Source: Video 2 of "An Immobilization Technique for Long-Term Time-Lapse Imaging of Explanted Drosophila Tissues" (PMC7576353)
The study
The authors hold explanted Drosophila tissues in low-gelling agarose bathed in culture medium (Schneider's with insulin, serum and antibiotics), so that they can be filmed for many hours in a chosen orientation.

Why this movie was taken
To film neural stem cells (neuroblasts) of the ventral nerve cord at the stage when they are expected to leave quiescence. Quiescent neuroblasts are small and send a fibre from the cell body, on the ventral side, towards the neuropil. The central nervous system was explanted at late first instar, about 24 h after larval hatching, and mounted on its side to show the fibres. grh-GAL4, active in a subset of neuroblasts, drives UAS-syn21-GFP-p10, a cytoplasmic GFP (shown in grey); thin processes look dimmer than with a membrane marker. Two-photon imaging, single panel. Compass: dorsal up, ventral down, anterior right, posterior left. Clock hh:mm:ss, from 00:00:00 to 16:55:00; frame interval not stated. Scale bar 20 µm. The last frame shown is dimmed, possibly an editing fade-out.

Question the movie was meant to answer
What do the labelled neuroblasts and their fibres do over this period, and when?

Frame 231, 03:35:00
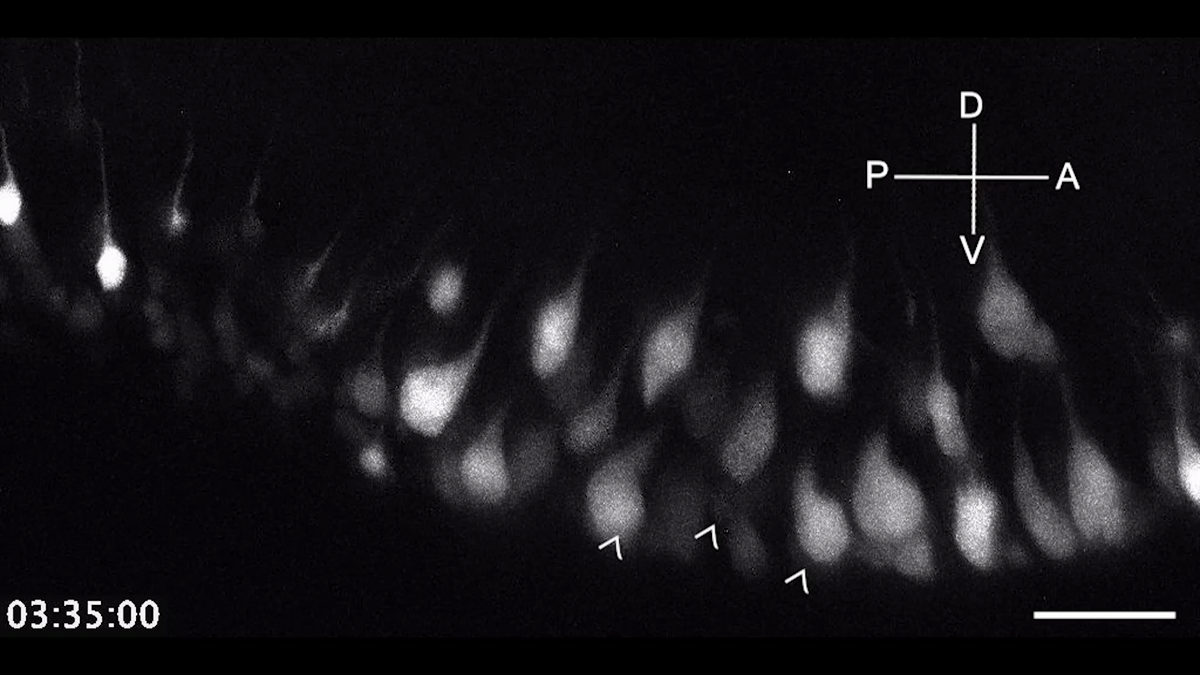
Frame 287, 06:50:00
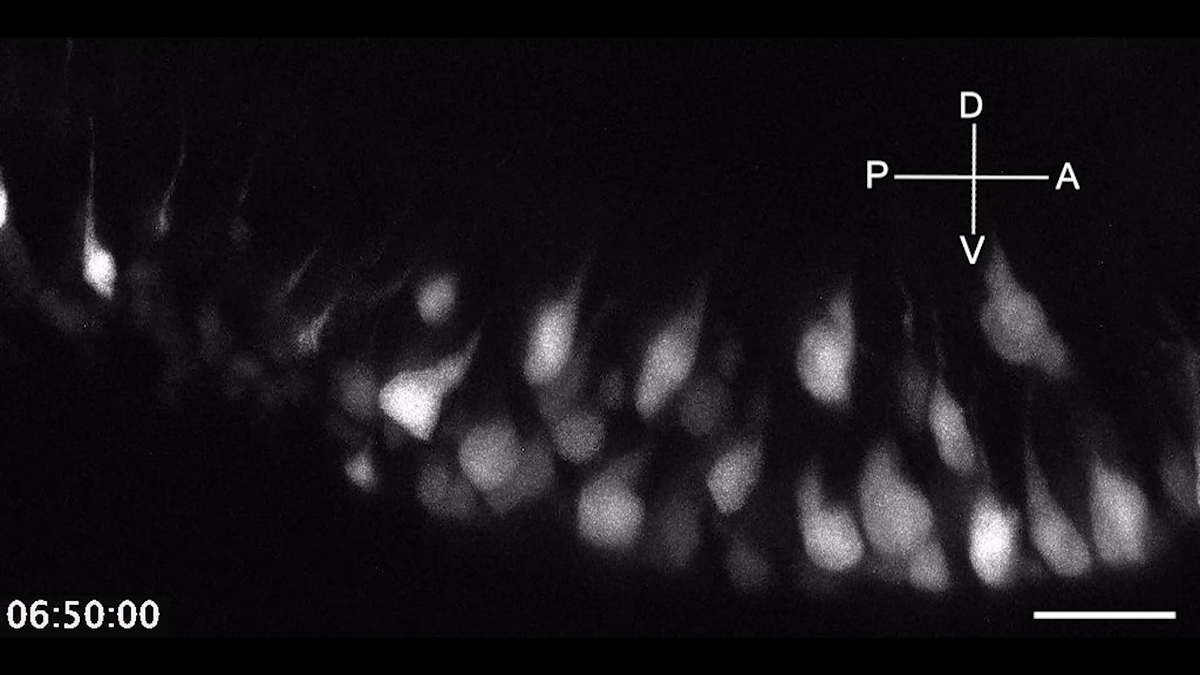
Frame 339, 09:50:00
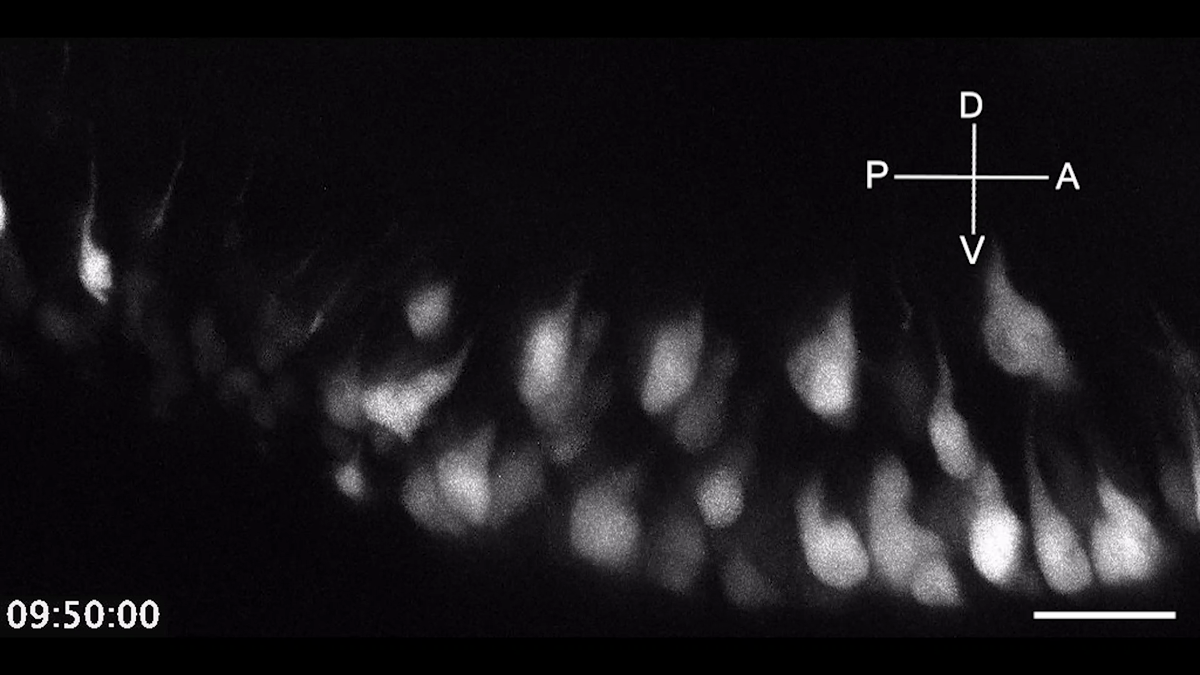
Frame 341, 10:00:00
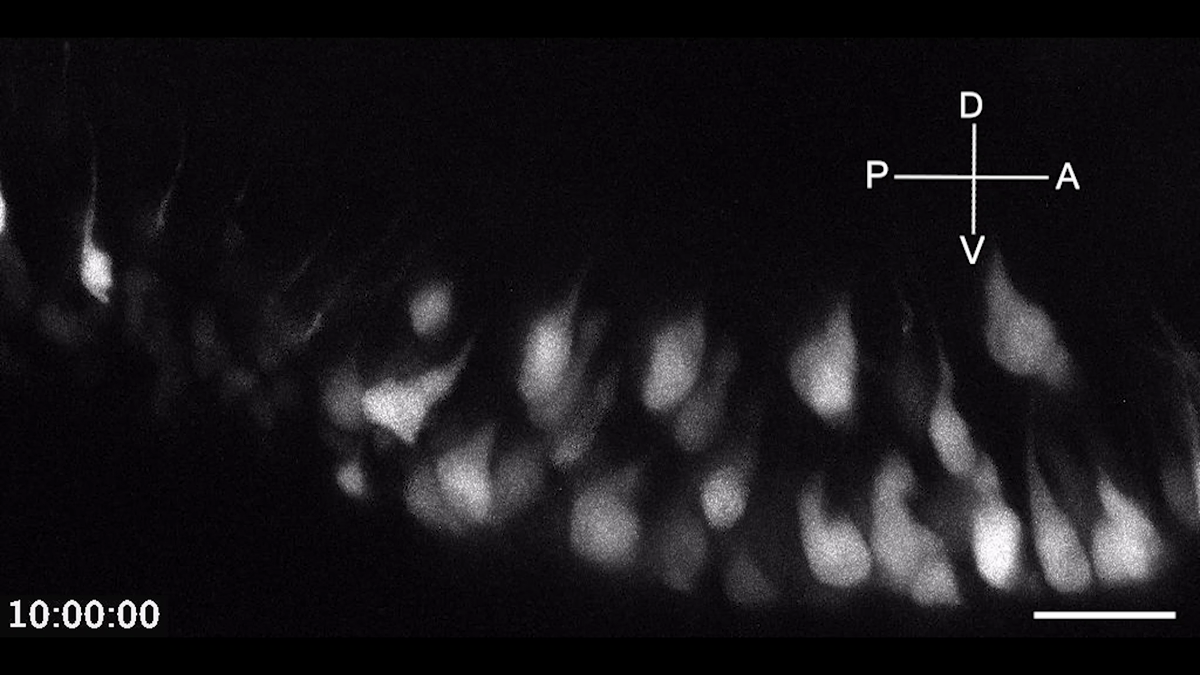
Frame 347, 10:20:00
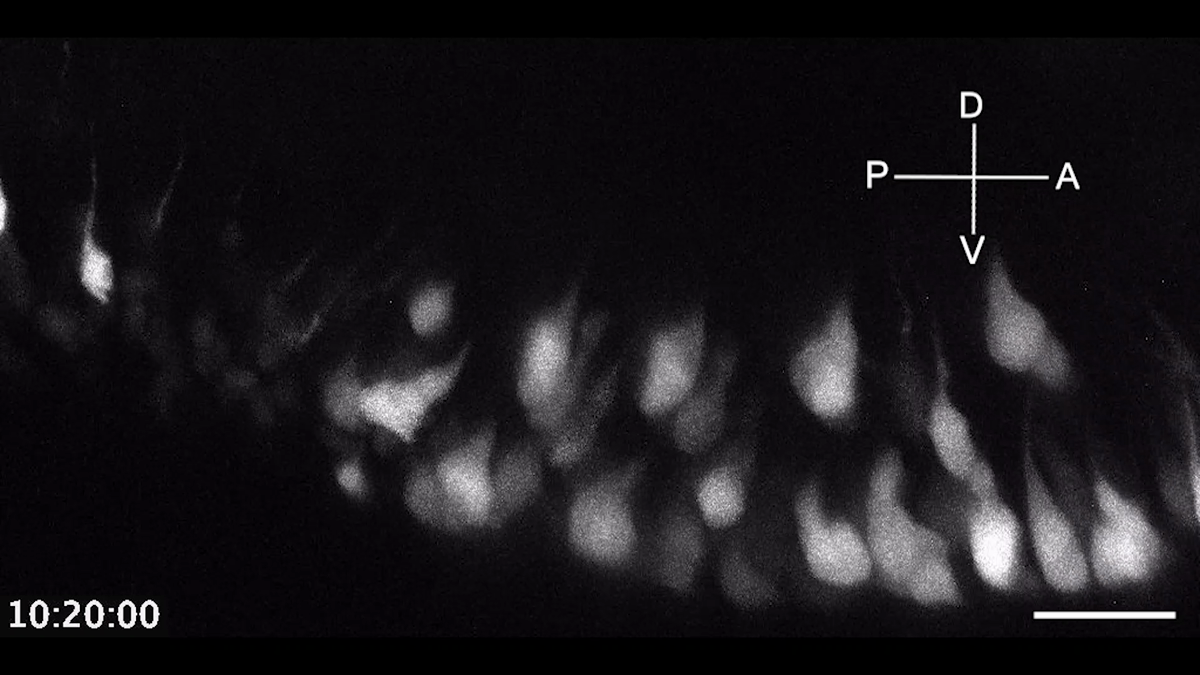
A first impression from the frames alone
Dorsal lift of the soma may belong to the first division after quiescence, not to later ones. At first divisions rounded somata lie clearly nearer the neuropil: the middle arrowed cell at 03:50 by roughly 7 µm, the tall bright cell at 04:25 by roughly 4 µm, the dorsal-most cell at 05:00, where it stands clear of its dim neighbour, and the bright ventral cell at 09:10 by roughly 6 µm. At second divisions the tall bright cell at 12:40 rounds almost in place and the dorsal-most cell at 10:35 moves ventral-anteriorly. This matches the notes' finding that the process vanishes at first divisions and persists at later ones. A fibre continuous with the mother could pull or guide the rounding soma only while the mother still holds it. The first daughter may instead simply occupy the space. The sample is small and positions are estimated by eye.

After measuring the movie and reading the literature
Stem cell body jumps inward mainly when waking
In one fly nerve cord, 10 of 10 tracked neural stem cells shifted their cell body 3 to 8 micrometres towards the wiring layer just before the division taken as their first after dormancy, while 8 of 8 later divisions in seven of them gave 2 micrometres or less.

The cause could not be tested: no fibre was cut and no daughter removed. What can be seen is a clear difference between divisions. In this one explant, 10 of 10 neuroblasts moved their cell body 2.9-7.9 µm towards the neuropil before the division taken as their first after quiescence. At 8 of 8 later divisions, in seven of the same cells, the shift was 2.1 µm or less (median 0.5). All seven paired cells lifted less the second time (p=0.016). The first reader's observation is confirmed and extends to more cells than they listed.

Several results soften it. Judged against the position after division instead of before, the groups touch: the tall bright cell falls 4.0 µm after its first division and 3.4 after its second. That cell's tracking noise reaches 2 µm. One tall-process cell shows only 1-2 µm at three divisions; it appears to carry progeny at time zero, but if not, the count is 10 of 11. Rank was judged by eye, and movement in depth is unseen.

Drift is not the cause, since neighbours stay put. Nor is age in culture: the bright ventral cell lifts at a first division after nine hours, while the right arrowed cell does not at its second near six. Becoming round is not enough either: lift leads rounding by 5-15 min in six of eight cells, though two show no lead, and later divisions round without comparable lift.

Why mainly the first? The source reports that the fibre stays through the first division and goes to the first ganglion mother cell. In Movie 3 one such fibre-holding daughter moves basally before it divides. The movement leans the same way as the fibre in seven of eight cells, but the angle correlation is not significant and one trace failed. "Whoever owns the fibre jumps" fits best; a daughter filling the dorsal space remains a serious rival for the later absence.

The nearest paper is the source itself. Its Fig. 2B legend says the example neuroblast moves dorsally and then rounds, and Movie 3 labels the daughter's move. Left as new are the measured lift in ten cells and its near-absence at later divisions. A similar jump along a basal process is known in human outer radial glia. My search covered open titles and abstracts only. Cutting the fibre before the first mitosis, and ablating the first daughter before the second, would decide.

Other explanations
1. The first daughter fills the dorsal space and blocks the mother: 0.30. For: a GMC lies dorsally at second divisions. It accounts for the later absence but not by itself for the initial move. The pixels cannot separate it from the fibre reading; ablating the GMC would.
2. Other changes with reactivation (larger soma, crowding, glial wrapping, adhesion): 0.15. For: somata of several cells are larger by the later division (a check tracks). Against culture age alone: the right arrowed cell lifts 0.4 µm at its second division near 05:55, the bright ventral cell 4.7 µm at its first near 09:10.
3. Rounding or absorption of the fibre cone moves the centroid: 0.06. Against: half-lift leads by 5-15 min in 6 of 8; later divisions gain radius 1.1-1.3 fold without comparable lift. For: 2 of 8 show no lead at 5 min sampling.
4. Drift, focus or display: under 0.04. Against: neighbours stay in place while cells move at different times. Motion in depth was not measurable.
5. Misassigned rank: would give at most one counted exception, the tall-process cell (10 of 11 instead of 10 of 10), though cells that divided before filming cannot be ruled out elsewhere.

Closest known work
PMC7576353 (source, opened; nearest): dorsal movement before a first division, fibre inheritance, and basal GMC movement. Left as new: measured lift in 10 cells and its near-absence at 8 later divisions.
PMC7467727 (opened, passages): human outer radial glia show mitotic somal translocation along the basal process, said to depend on its integrity. Same kind of jump then divide. Differs in species, and the passages read do not confine it to a first division after quiescence.
PMC6138640 (opened, passages): the last-born GMC orients the next neuroblast division. Relevant to the daughter rival; concerns the division axis, not soma lift, in the passages read.
PMC10913722 (opened, passages): review citing the source on fibre inheritance; no soma lift in the passages read.
PMC13226747 (opened by word search): no match for soma, translocation, protrusion or live imaging.
PMC6874589 (abstract only): mitochondria in quiescent protrusions.

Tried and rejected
Culture age as cause: rejected. Rounding alone: unlikely for 6 of 8, unresolved for 2 of 8. Drift: rejected. Fibre-direction test: 7 of 8 same sign but r=0.69, p=0.06, with one failed trace, so it counts only as weak support. My earlier statement that only two cells moved anteriorly was wrong: four moved 2.3-3.8 µm anteriorly. No-overlap holds only for the pre-mitotic reference. Movie 3 part 1 as replicate: unusable. No micrometre value claimed for the GMC move, because the field drifts. Not run, not possible here: fibre cut, GMC ablation, motion in depth, blinded rank assignment.

